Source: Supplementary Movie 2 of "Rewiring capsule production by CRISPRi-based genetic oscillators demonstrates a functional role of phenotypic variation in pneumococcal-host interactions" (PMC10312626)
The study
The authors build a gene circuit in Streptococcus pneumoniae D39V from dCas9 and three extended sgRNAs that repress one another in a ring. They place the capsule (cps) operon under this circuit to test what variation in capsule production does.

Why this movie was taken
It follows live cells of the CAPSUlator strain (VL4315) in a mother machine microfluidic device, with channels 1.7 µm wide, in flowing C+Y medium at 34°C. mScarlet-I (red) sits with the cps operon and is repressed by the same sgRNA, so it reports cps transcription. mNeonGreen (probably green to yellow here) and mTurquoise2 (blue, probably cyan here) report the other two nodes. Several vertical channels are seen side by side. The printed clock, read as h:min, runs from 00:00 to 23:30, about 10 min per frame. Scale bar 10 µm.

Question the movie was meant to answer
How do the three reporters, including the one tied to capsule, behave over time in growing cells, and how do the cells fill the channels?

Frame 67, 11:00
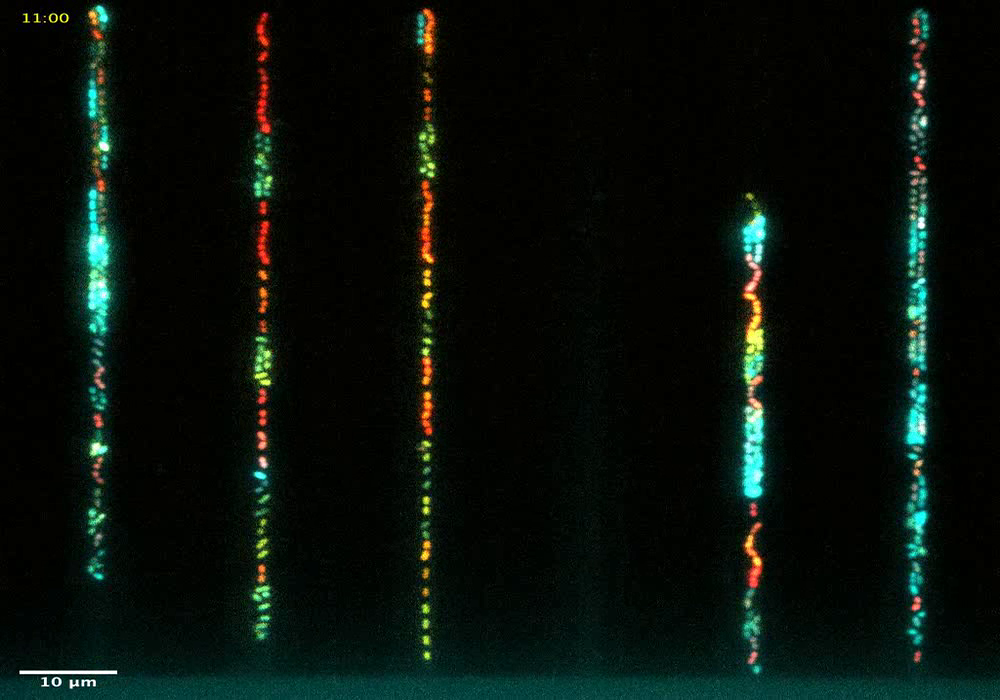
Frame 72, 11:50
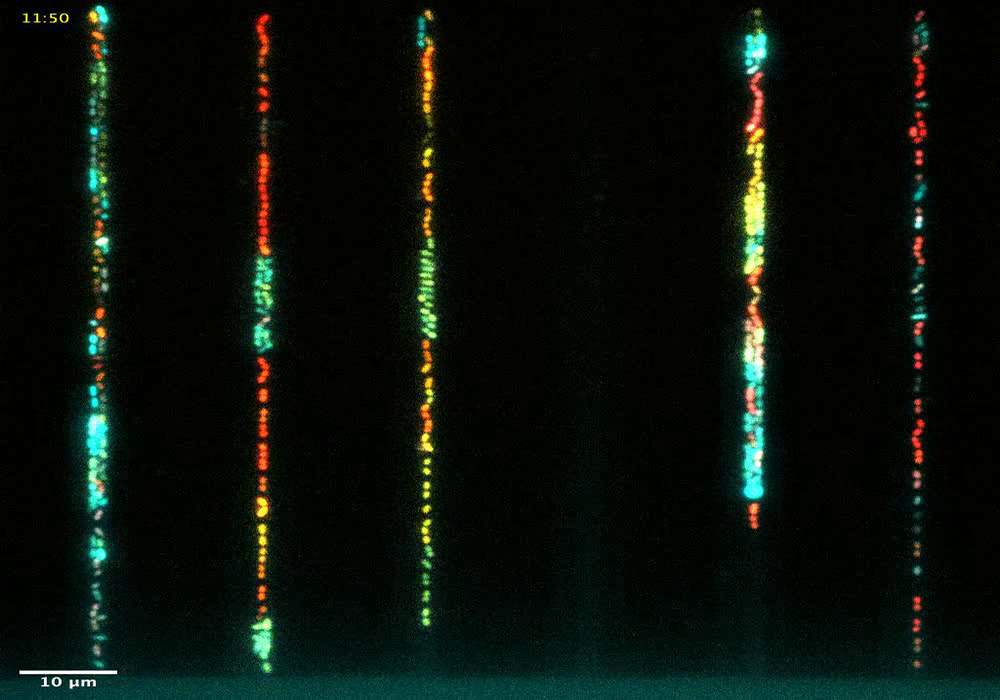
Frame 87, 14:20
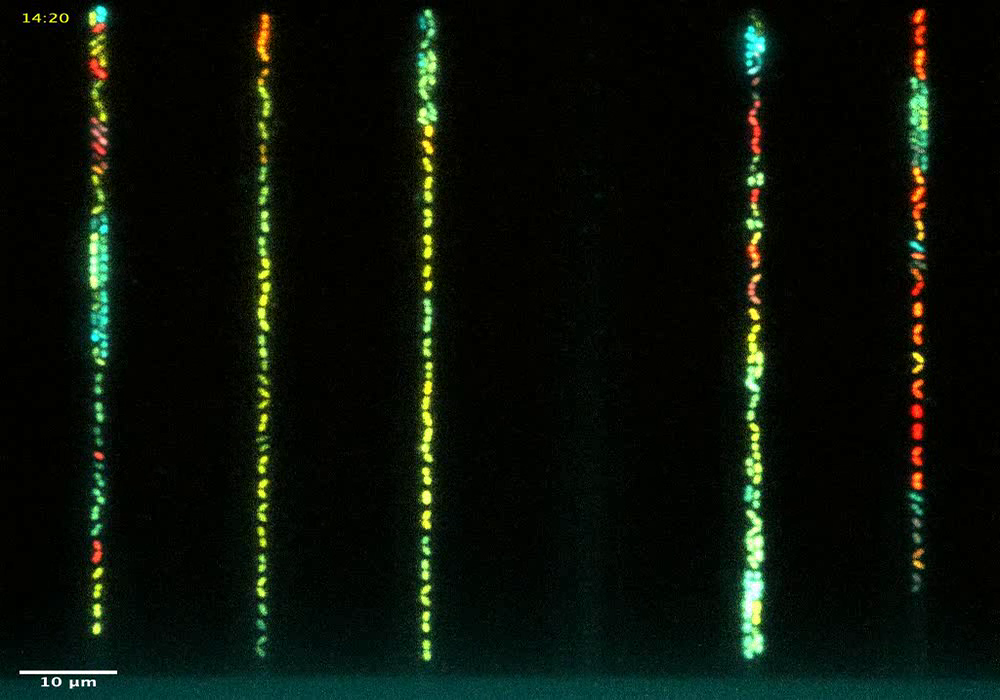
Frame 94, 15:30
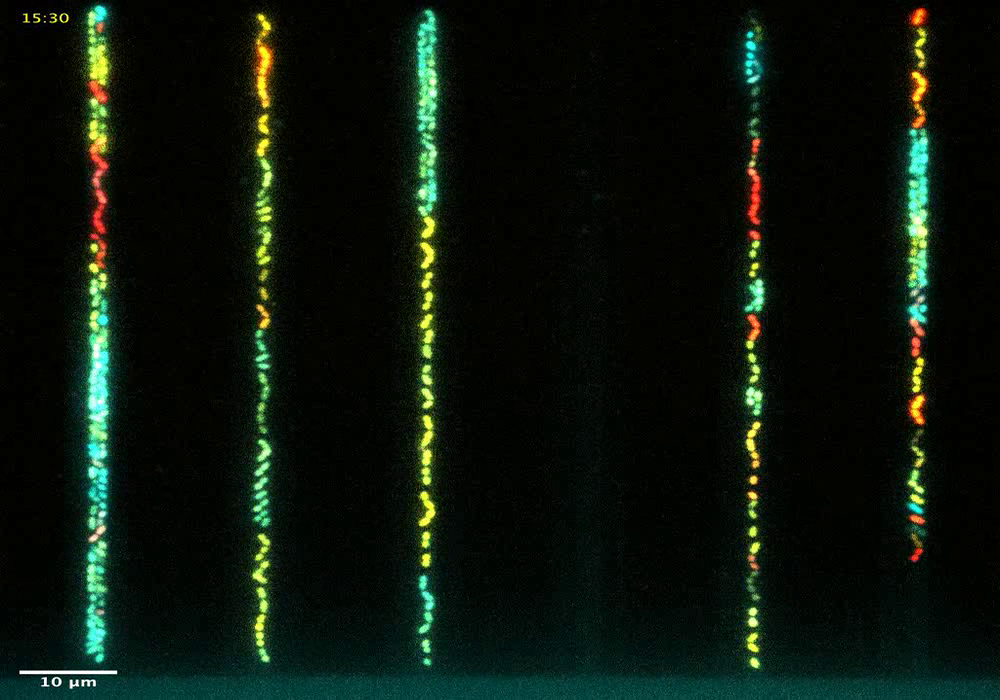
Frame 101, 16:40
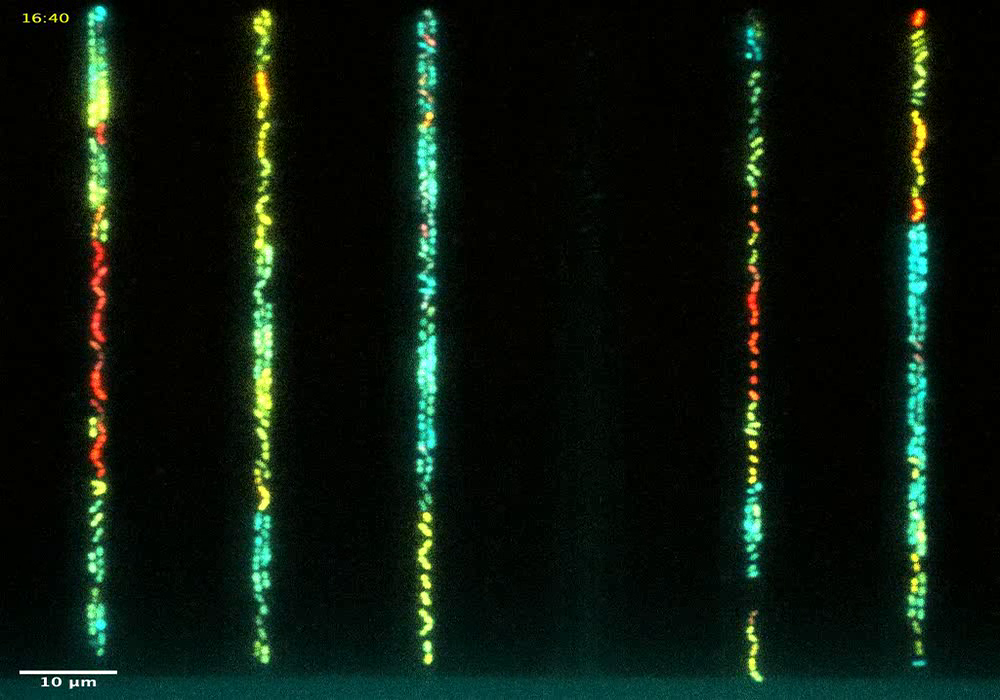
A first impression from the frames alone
Packing follows a lineage's recent cps history rather than its current reporter state. Frames: lineages that just passed through strong mScarlet-I stay single file even after becoming mNeonGreen-rich (about 13:20-15:30). Clones that stayed mScarlet-I-poor pack side by side between single-file runs in the same column (about 11:00-12:10 and 13:20-15:30). Cells in one column share a channel and an outflow path, so flow alone explains this less well. Inference: capsule made earlier may persist on the surface and give several generations of memory in adhesion or packing. Jams and outflow also change spacing, so the cause is open.

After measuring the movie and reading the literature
Recently capsule-on green cells mostly stay single file
In pneumococci whose capsule genes are switched by a synthetic clock, green cells that were recently red are mostly in single file, but the cells' present three-colour state already accounts for nearly all of their packing, so an extra memory of past capsule expression is not shown.

The tests that would show an extra memory mostly came out against it. When windows with rising and falling red are matched within channel on current red, green, blue and depth, width differs by 0.02 px (242 pairs, CI [-0.31,0.26]). Past red adds 0.007 to a held-out R2 of 0.670, and low-red matched windows show no clear effect. Tests with an acapsular or always-on ring strain and a live capsule stain are not available here.

The scenes themselves are real. Yellow-green columns that had been red stay single file near 13:20-15:30, and a teal-green cluster packs two abreast between red runs in the last channel. Of the two 'red-poor' clusters examined, one holds; the other arises from a pink-tan single chain. Across the movie, green-dominant windows are double in 180 of 1235 if red 10-200 min earlier and in 101 of 259 if not, a contrast present in three of five channels and absent in two. With blue held in a middle bin it is 31% of 393 against 61% of 182; in the bin below, 7% against 18%, with a CI that just includes zero. Matching all colours leaves -0.23 px over all windows. So a small residue of history may exist.

What is clear is narrower: mScarlet-I alone is a poor and lagging guide to packing, while the present three-colour state is a good one, with blue alone at r=0.72. The circuit offers a reason (inference): ext-sgRNA2 is made when cps is on and represses mTurquoise2, so low blue marks recent cps activity. History and phase are then nearly the same thing. The paper's stained snapshot, however, shows no capsule-blue correlation.

A cps-linked cause is favoured by Movie S1, where the ring runs but cps is native: 0.1% of windows are double against 43.6%, and blue-rich ones never. That argues against colour or ring phase acting alone, though lane width and run may differ. Jams also matter: red cells side by side in the last channel fell into single file within 20-30 min of release with red nearly unchanged. Chaining and capsule bulk cannot be separated, and capsule persistence itself is untested.

The source paper already reports single-row red and double-row blue cells and says capsule takes several generations to gain and lose. What is left is a qualification of its Fig 2d caption: in this movie, recently red green cells mostly do not lie two abreast. I rate it a modest new case of a known kind.

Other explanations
1. A separate memory beyond the three reporters, by persistent capsule (about 15-20%). For and against as above; residual effects could also come from noisy or clipped colour values.
2. Jams, outflow and inherited row geometry (about 10% as main cause; certainly contributes). For: at the top of x=918 width falls 3.94 (frame 70) to 2.63 (72) and 2.17 (73) while red barely changes (147, 160, 162; a check, seen); x=754 holds a jam in frames 67-79. Against: local expansion hardly correlates with width (r=-0.06) and clusters alternate within one column.
3. Chaining instead of capsule bulk: Fig 2d draws both together. Not separable here.
4. Display artefact (<5%): bright blue broadening the mask. Against: width vs blue fraction r=0.01 in Movie S1, double rows visible by eye. Width does correlate with total brightness (0.43 here; 0.26 in S1). Clipping and the assumed colour table make red in yellow cells uncertain, though two tables agree.
5. A different lane width or run between movies is not excluded for the S1 comparison.

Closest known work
Nearest: PMC10312626 (opened), same movie; single-row red and double-row blue, capsule as cause, and several generations for capsule gain and loss. Left as new: green cells split by recent red history, and current colours nearly sufficing.
PMC10656556 (opened, passages): journal version, same statements.
PMC7959565 (opened, passages): its ref 50 for capsule timing; inducible cps circuits with high/low capsule by stain; no channel packing in the passages read.
PMC10233549 (opened, passages): capsule made at the septum and attached to peptidoglycan; pole wall stable for many generations. Makes persistence plausible; no packing.
PMC4177670 (abstract opening only): memory by inherited stable proteins in E. coli.
PMC12505892 (abstract opening only): capsule heterogeneity in Klebsiella and Acinetobacter.

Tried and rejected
The hysteresis I first put forward as memory: it vanishes once green and blue are matched. Cell counts for linear density: bright clusters merge (r with width 0.1-0.34 in three channels). First tracker: false jumps, replaced. First regression returned nothing, redone. Cross-channel matching gave -1.03 px in 57-101 but mixes channel differences (x=98 is always wide); within channel it is -0.33. Adding flow lowered held-out R2 (0.67 to 0.536; 57-101 0.591 to 0.402). Past red on top of flow gives 0.538 overall and 0.480 in 57-101, the latter a gain that favours history but in a poorly fitting model. The automatic back-trace of the x=427 clone crossed into neighbouring red cells; the frames were read by eye instead.

